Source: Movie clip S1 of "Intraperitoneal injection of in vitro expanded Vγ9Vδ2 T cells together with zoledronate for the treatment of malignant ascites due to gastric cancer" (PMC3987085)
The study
The authors expand Vγ9Vδ2 T cells from patients' blood with zoledronate and interleukin-2, inject them into the peritoneal cavity of patients with gastric cancer ascites, and monitor safety and immune activity. Zoledronate makes phosphoantigens build up in tumour cells, which these T cells can sense.

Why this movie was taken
It is the in vitro companion to the patient samples. EpCAM+ gastric cancer cells were enriched from ascites fluid of patient 2325, labelled with the dye PKH-26 (red), and plated on a glass-bottom dish in medium with 5 µmol/L zoledronate. Once they had adhered, expanded Vγ9Vδ2 T cells from the same patient, labelled with CFSE (green), were added and the coculture was observed on an FV10i confocal microscope. The grey image appears to be transmitted light (not stated). Single panel; no clock or scale bar is visible in the frames supplied, and the frame interval is not given.

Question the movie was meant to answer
How do the patient's T cells behave towards the tumour cells from the same patient, and what happens to each cell type over time?

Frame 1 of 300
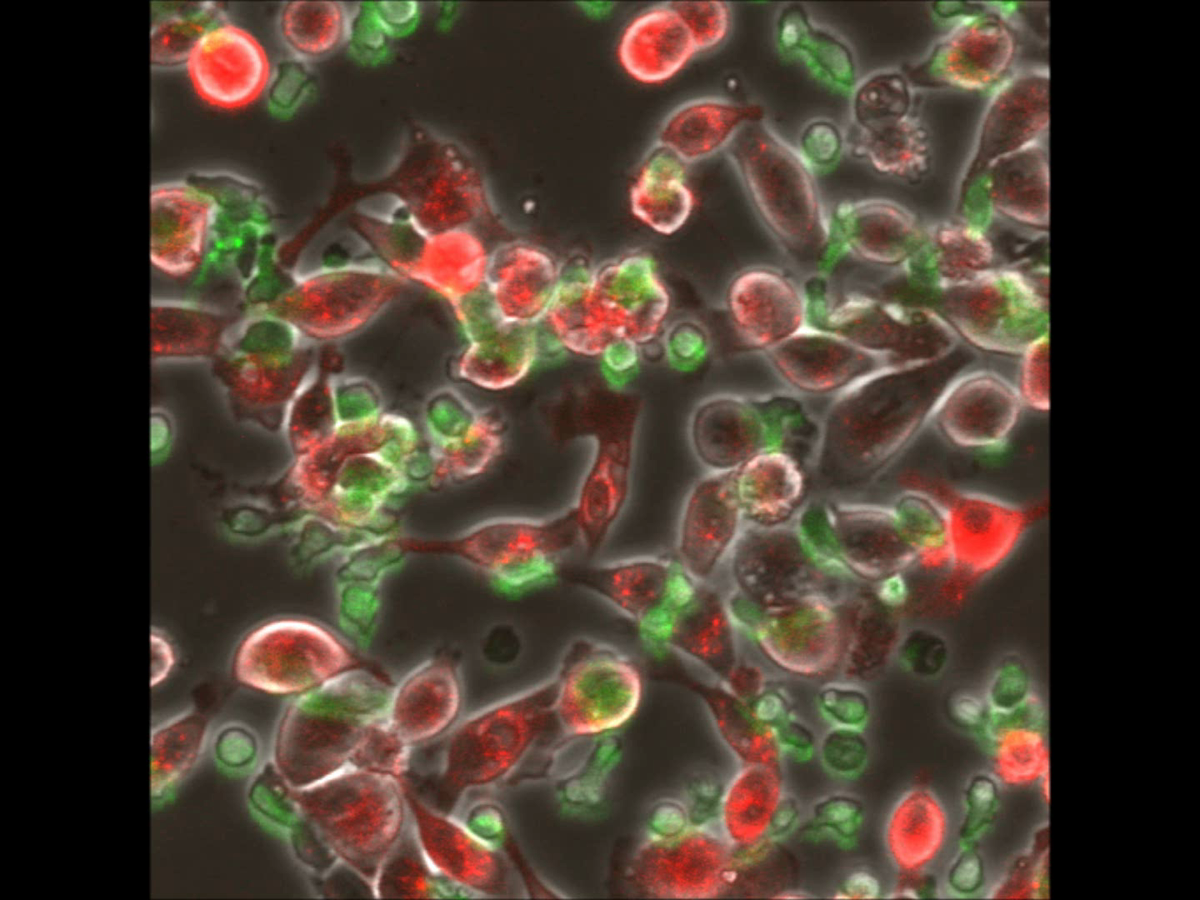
A patient's Vγ9Vδ2 T cells, labelled with CFSE, are meeting adherent gastric cancer cells from the same patient, labelled with PKH-26. From other work, zoledronate blocks farnesyl pyrophosphate synthase, so isopentenyl pyrophosphate builds up in the tumour cell. It binds the intracellular part of butyrophilin BTN3A1, which acts with BTN2A1 to engage the Vγ9Vδ2 receptor without classical MHC presentation. An activated T cell can then polarise toward its target and release perforin and granzymes. The movie probes whether contact leads to such killing, and how the T cells fare.

The encounter is already under way. Many tumour cells remain spread or spindle-shaped with processes gripping the dish, and their punctate PKH-26 suggests that labelled membrane has been internalised. The T cells are in mixed states: some round, others elongated as in crawling lymphocytes, and many pressed against tumour cells or gathered several to a target. Some tumour cells in these clusters are rounded and knobbly, and a few have blebbed surfaces, consistent with apoptosis. One frame cannot show that T cells caused this; damage during isolation or zoledronate itself could contribute, and smooth rounded cells may simply be weakly attached or dividing. Overlapping signals may reflect cells lying above one another rather than engulfment or dye transfer.

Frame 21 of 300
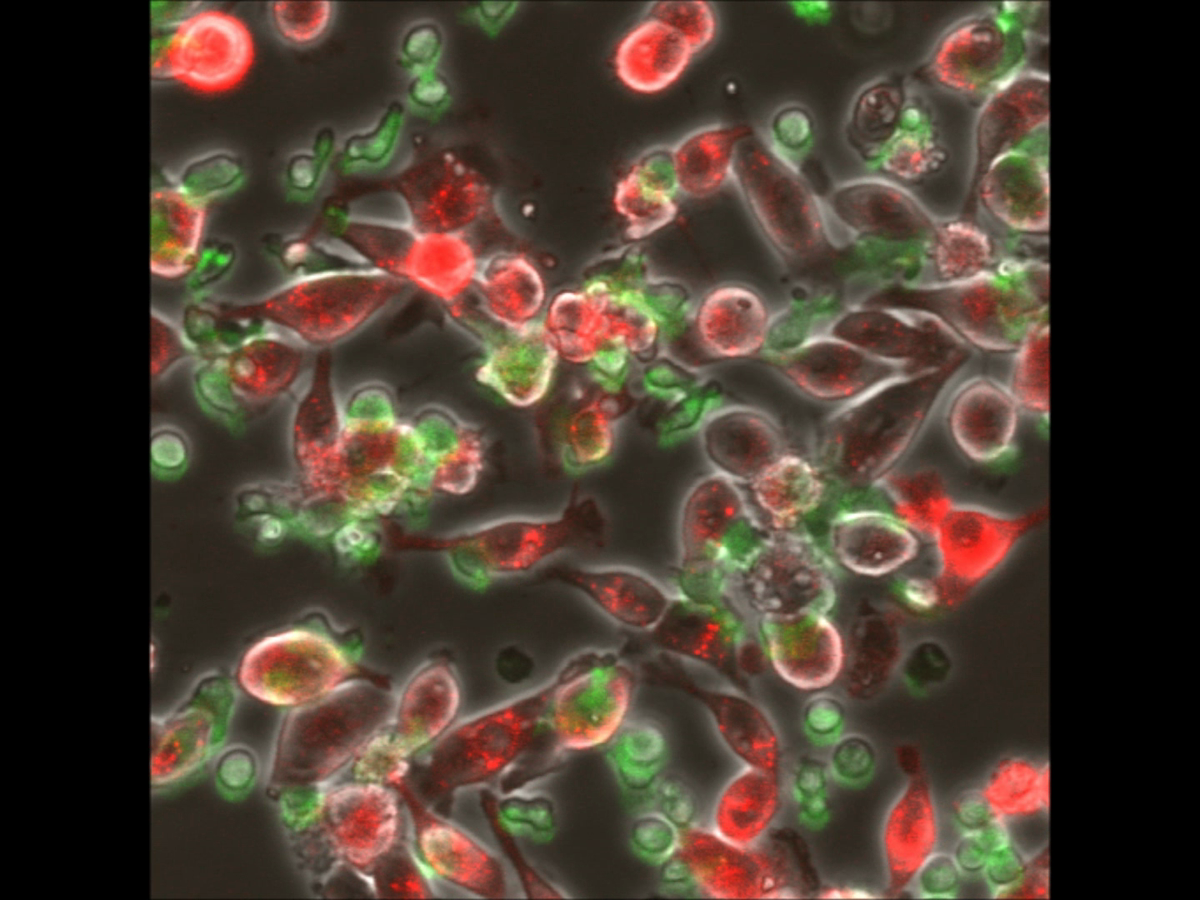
The T cells are searching and engaging at once: some crawl into new positions and change shape, while others stay clustered on the same tumour cells. Some contacted tumour cells now deteriorate, which strengthens the case for killing. In the centre, a spindle-shaped tumour cell pulls in its long body and rounds up with a T cell against it. Nearby, a vacuolated tumour cell becomes rough and frothy as T cells gather around it, and a neighbour flanked by T cells rounds into a compact oval. Near the lower edge, a polygonal cell also rounds and roughens.

Loss of adhesion followed by blebbing fits granzyme-triggered caspase activity, with ROCK1 cleavage driving cortical contraction, though neither is measured here. Many spread tumour cells, including some touched by T cells, still look intact, so contact is not immediately lethal. Zoledronate toxicity could contribute, and because few distinct moments are sampled, the delay from contact to damage cannot be timed.

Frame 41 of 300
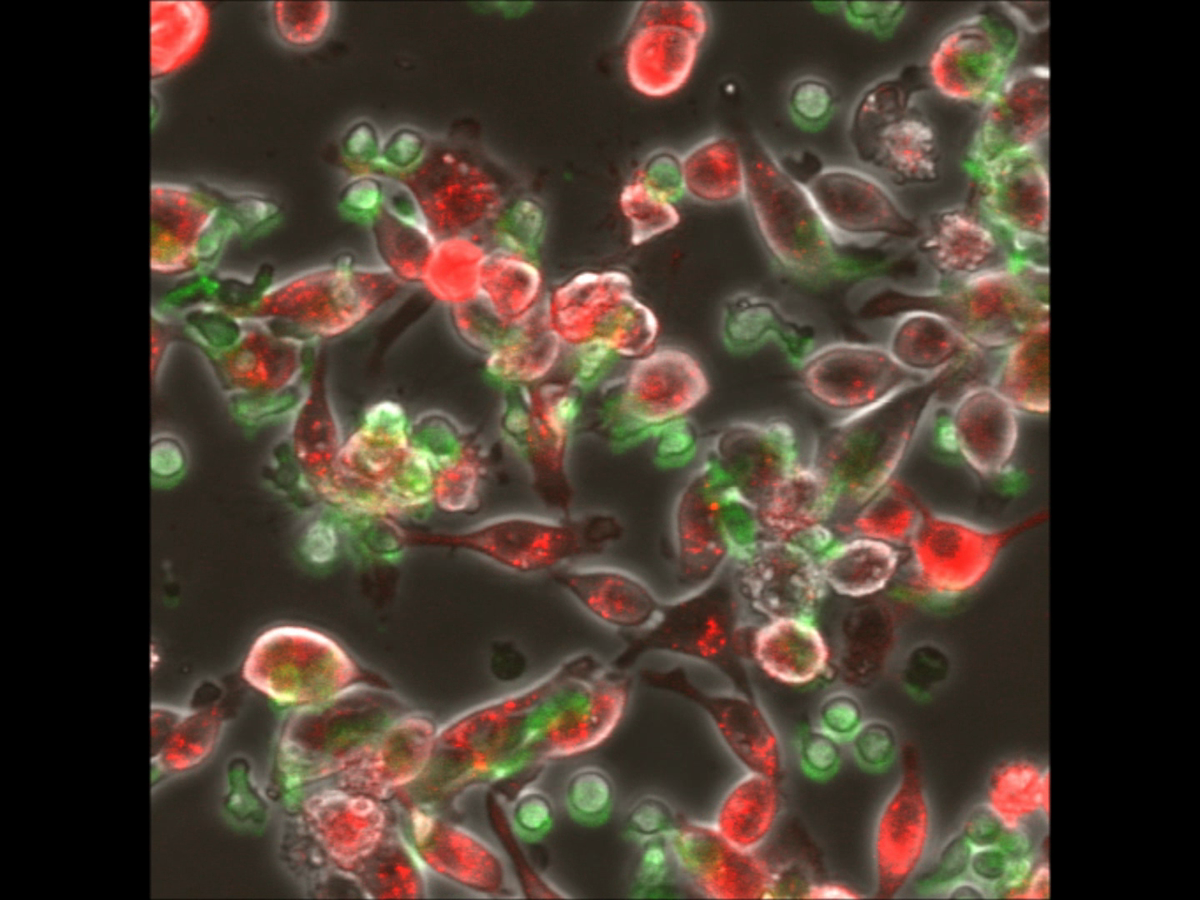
The T cells hold their contacts while some of the tumour cells they cover break down. In the cluster above and to the left of centre (the upper cluster), several T cells stay packed on a tumour cell they have covered since the first frame, and its spread body heaps up into a lumpy, granular mound. Collapse of the spread shape during sustained contact fits contact-dependent killing, probably by granule release, though T cells hid much of this cell at the start and zoledronate stress could sensitise it. In the central cluster, two tumour cells beside the frothy one, a pale oval cell and a bright round one, shrink and roughen, as expected of apoptotic contraction.

Contact is not always followed by damage. Elongated T cells crawl to a smooth oval tumour cell at the top of the central cluster and come to lie partly over it, yet its exposed edge stays smooth.

Near the upper right, a shrivelled tumour cell loses its CFSE-bright partner, so the T cell may have detached, a step needed for serial killing; no later kill by it is traced.

Correction: a central tumour cell that had rounded beside a T cell is elongated again, so rounding alone is not reliable evidence of death. Several other T-cell-contacted tumour cells also remain smooth and spread.

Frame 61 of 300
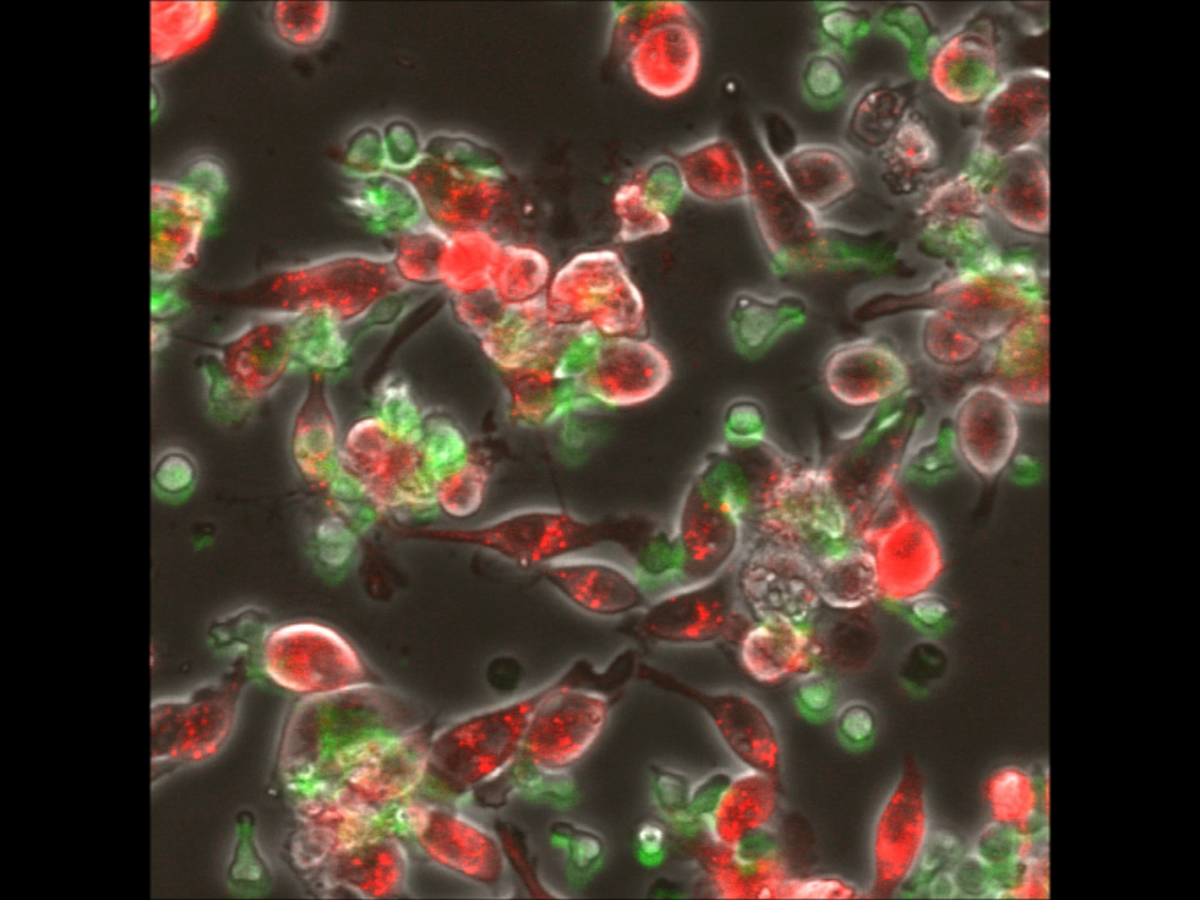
The T cells are both tightening and breaking contacts, and their targets respond unevenly. Above the central cluster, a spindle-shaped tumour cell among several T cells pulls its lower body upward until only a thin thread marks its former reach, probably a retraction fibre left as adhesions give way. This could be early injury, but since a rounded cell re-elongated earlier, it is not yet a death.

In the central cluster, T cells shift aside from the oval cell at the top, which emerges smooth with one T cell still at its apex, so their contact has not visibly harmed it. The knobbly body next to it, already rough at the first frame, loosens into a wider mass. Its pale oval neighbour rounds up and loses its bright edge, while the frothy cell persists, so damaged cells do not quickly disappear. The strongly PKH-26-labelled neighbour withdraws its long process and becomes compact, still smooth.

Near the lower centre, T cells leave two adjoining tumour cells that also stay smooth and well shaped. Not every contact is lethal within this window; weak phosphoantigen display or incomplete granule delivery could explain that, but neither is measured.

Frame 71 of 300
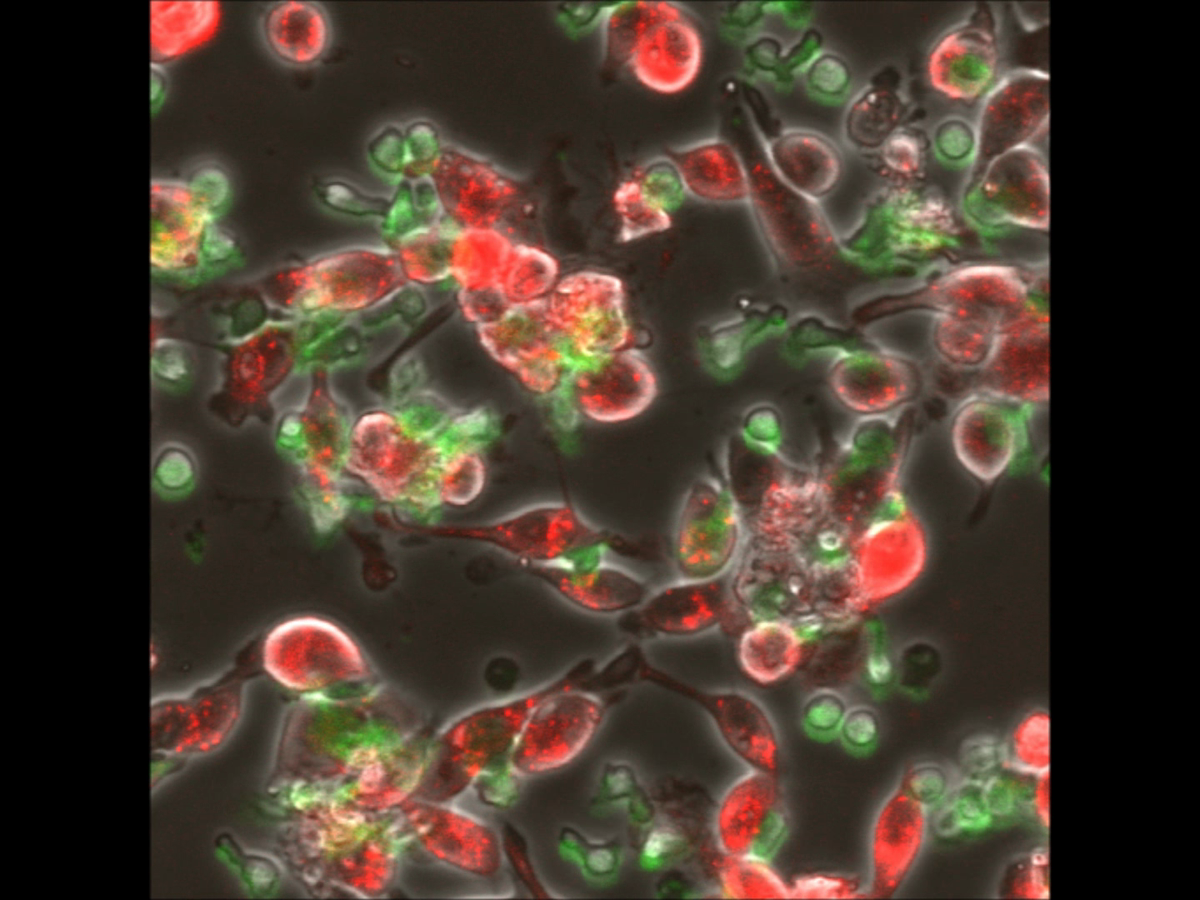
The T cells are redistributing across the tumour clusters, and damage is advancing in some of the cells they contact. In the central cluster, the pale oval tumour cell that had rounded up now loses its smooth outline and merges into a granular mass with the frothy cell. This progression suggests its rounding was an early stage of death, with failing membrane integrity probable but unmeasured. T cells have largely cleared the old rough body above it, and one now sits against the strongly PKH-26-labelled neighbour, which remains smooth. Such movement fits lymphocytes sampling new targets.

In the upper cluster, CFSE signal spreads over a folded, angular tumour cell as its surface turns knobbly. This body was already lobed, with T cells on it, at the first frame, so it is an old target roughening again rather than a new injury.

Elsewhere, a T cell moves between two spindle-shaped tumour cells, and another covers an oval cell without visible harm. Near the lower right, a spindle cell draws in its pointed tip where T cells arrive, a response that may yet reverse.

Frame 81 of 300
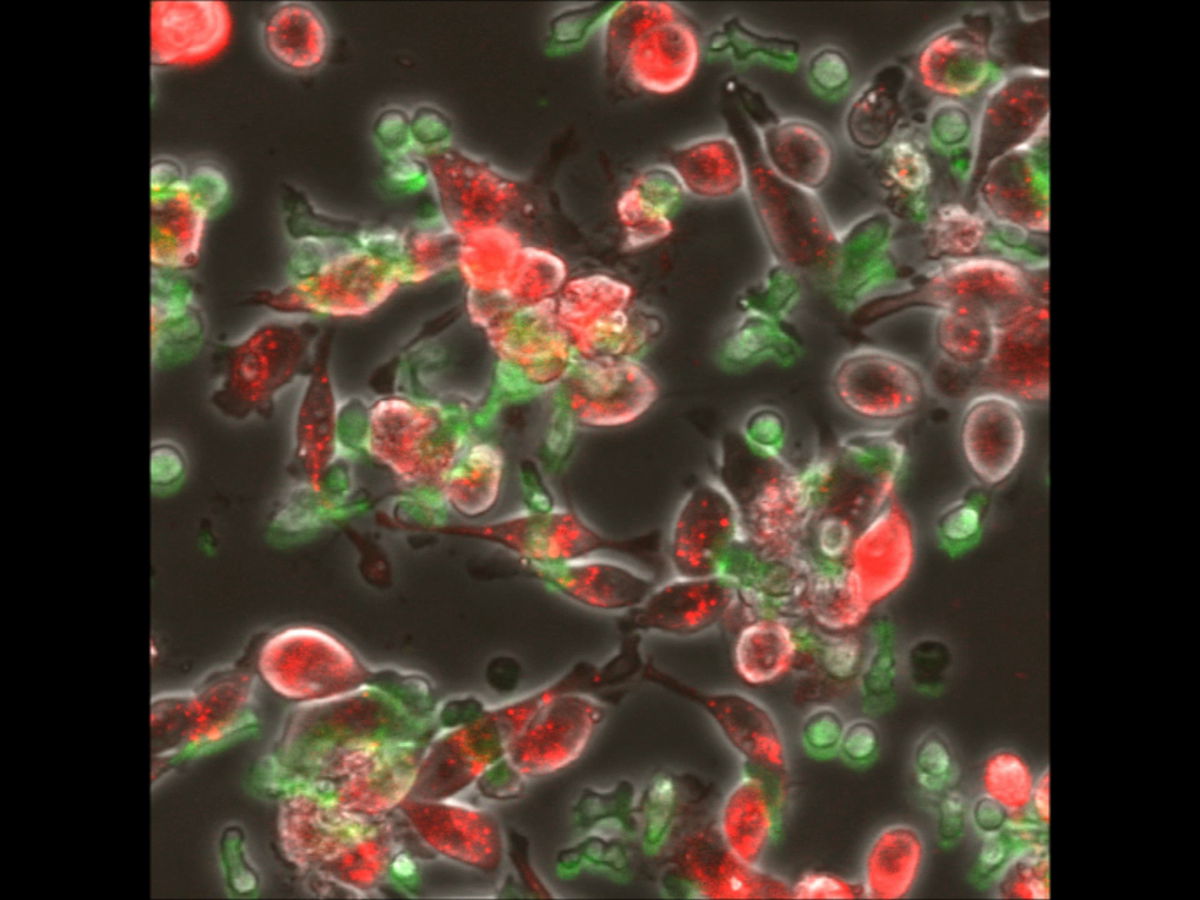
The T cells are scanning quickly, leaving many tumour cells unharmed while damage in others persists. Beside the central cluster, a T cell that had covered an oval tumour cell has cleared it, with CFSE now between that cell and the damaged mass, and the oval cell remains smooth with distinct PKH-26 puncta. An oval cell near the right side and a slender spindle cell on the left also stay intact after losing their T cells. The strongly PKH-26-labelled neighbour even draws out a pointed upper end, so its earlier compaction was not death.

In the upper cluster, the knobbly angular cell stays contracted and rough after most CFSE signal moves off it. This fits injury that continues once granules have been delivered, although delivery is not seen. CFSE now overlies the smooth cell below, whose upper surface turns pale and uneven, either early damage or simply T cells lying on top.

Near the lower right, the spindle cell becomes a smooth oval as nearby T cells disperse. Its retraction has not reversed, but it shows no blebbing.

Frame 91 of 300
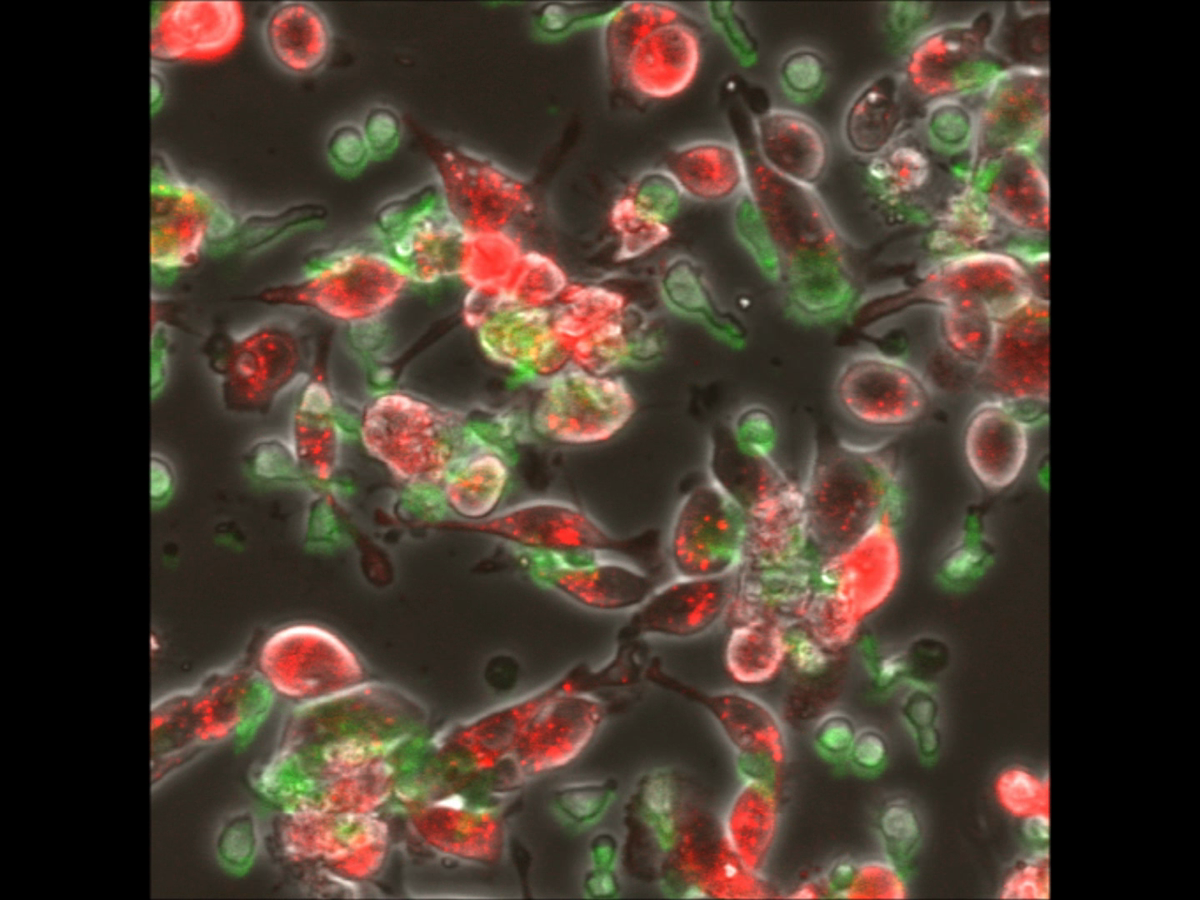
The T cells are shifting between neighbouring targets, and one long-held target is exposed as damaged. In the upper cluster, most T cells have moved off the tumour cell they had packed onto since the first frame, leaving a compact, lumpy body. Breakdown after prolonged contact with several T cells is what accumulated sublethal hits produce in other solid-tumour co-cultures (PMC8410835), though hits are not measured here. Nearby, T cells largely uncover a spindle-shaped tumour cell, which is still smooth with distinct PKH-26 puncta, and crowd onto the small cell beside it, hiding its outline. At the base of the cluster, diffuse CFSE now covers the smooth cell that had turned pale on top, and it looks granular throughout. Overlying T cells are the simplest explanation for both, so damage is not shown, and dye transfer cannot be excluded.

Other contacts end without visible harm. A group of T cells leaves the tip of the tapered cell above, and CFSE clears from one spindle cell near the centre while T cells stay on its partner. Killing thus seems to depend on more than touch, perhaps on contact duration or how many T cells deliver granules, as known for cytotoxic lymphocytes elsewhere. Neither is measured here.

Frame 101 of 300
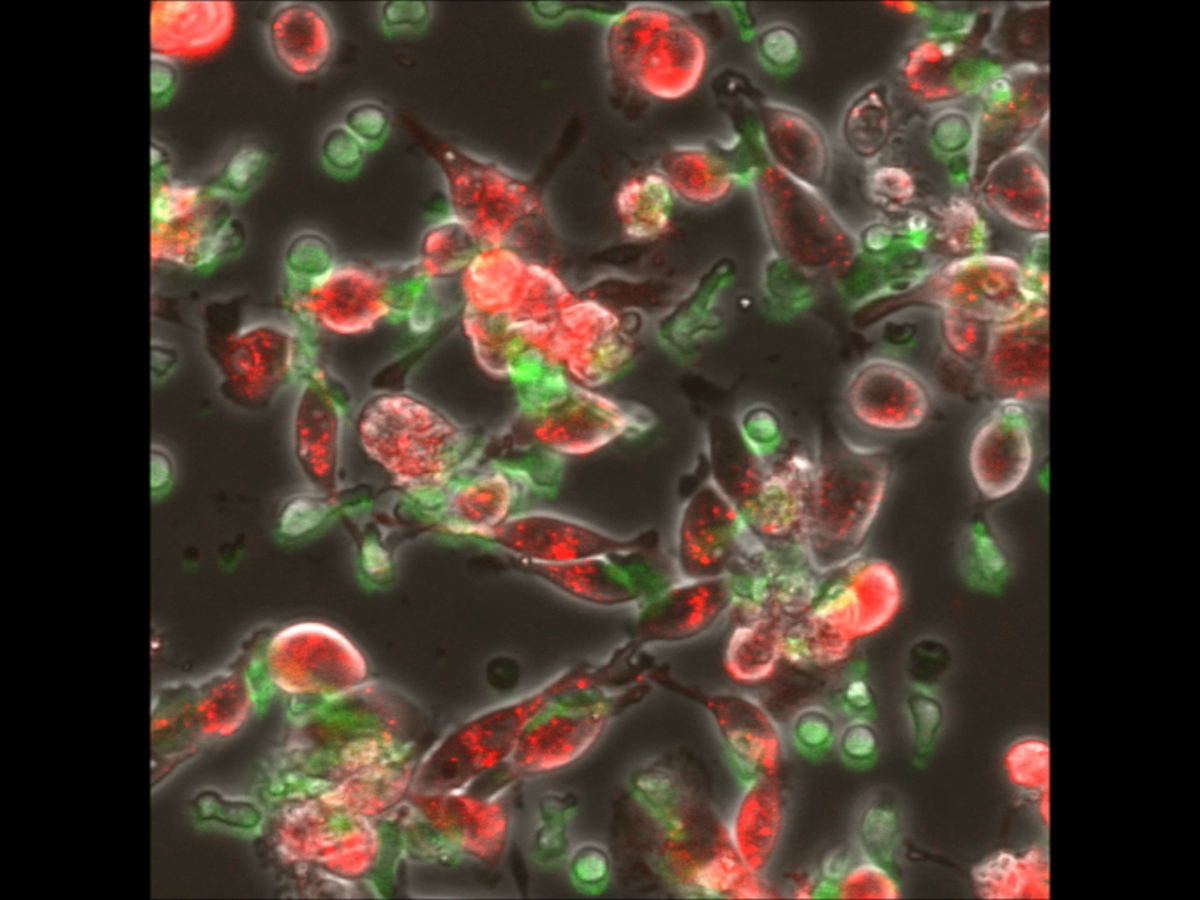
The T cells are still moving among several targets, and the tumour cells show breakdown, retraction and resilience side by side. In the upper cluster, the compact cell that T cells had left becomes a rounded, frothy body packed with refractile granules, consistent with a dying cell breaking down after its attackers have moved. A spindle-shaped tumour cell above it withdraws its long process and rounds up, its edge uneven, with T cells now at opposite ends. Cortical contraction and loss of adhesion would produce this, perhaps as early injury, though other cells have reversed similar changes.

The cell at the base of this cluster is angular and largely smooth now that CFSE gathers at one end, and the small neighbour that T cells had crowded is smooth once uncovered, though compact, so both have come through contact so far.

In the central cluster, the strongly PKH-26-labelled cell loses its pointed end and becomes rounder beside CFSE signal, while its angular neighbour remains smooth after its T cell leaves. The older granular mass persists. Near the lower right edge, a tumour cell is now strongly blebbed, consistent with apoptosis, but no trigger is visible.

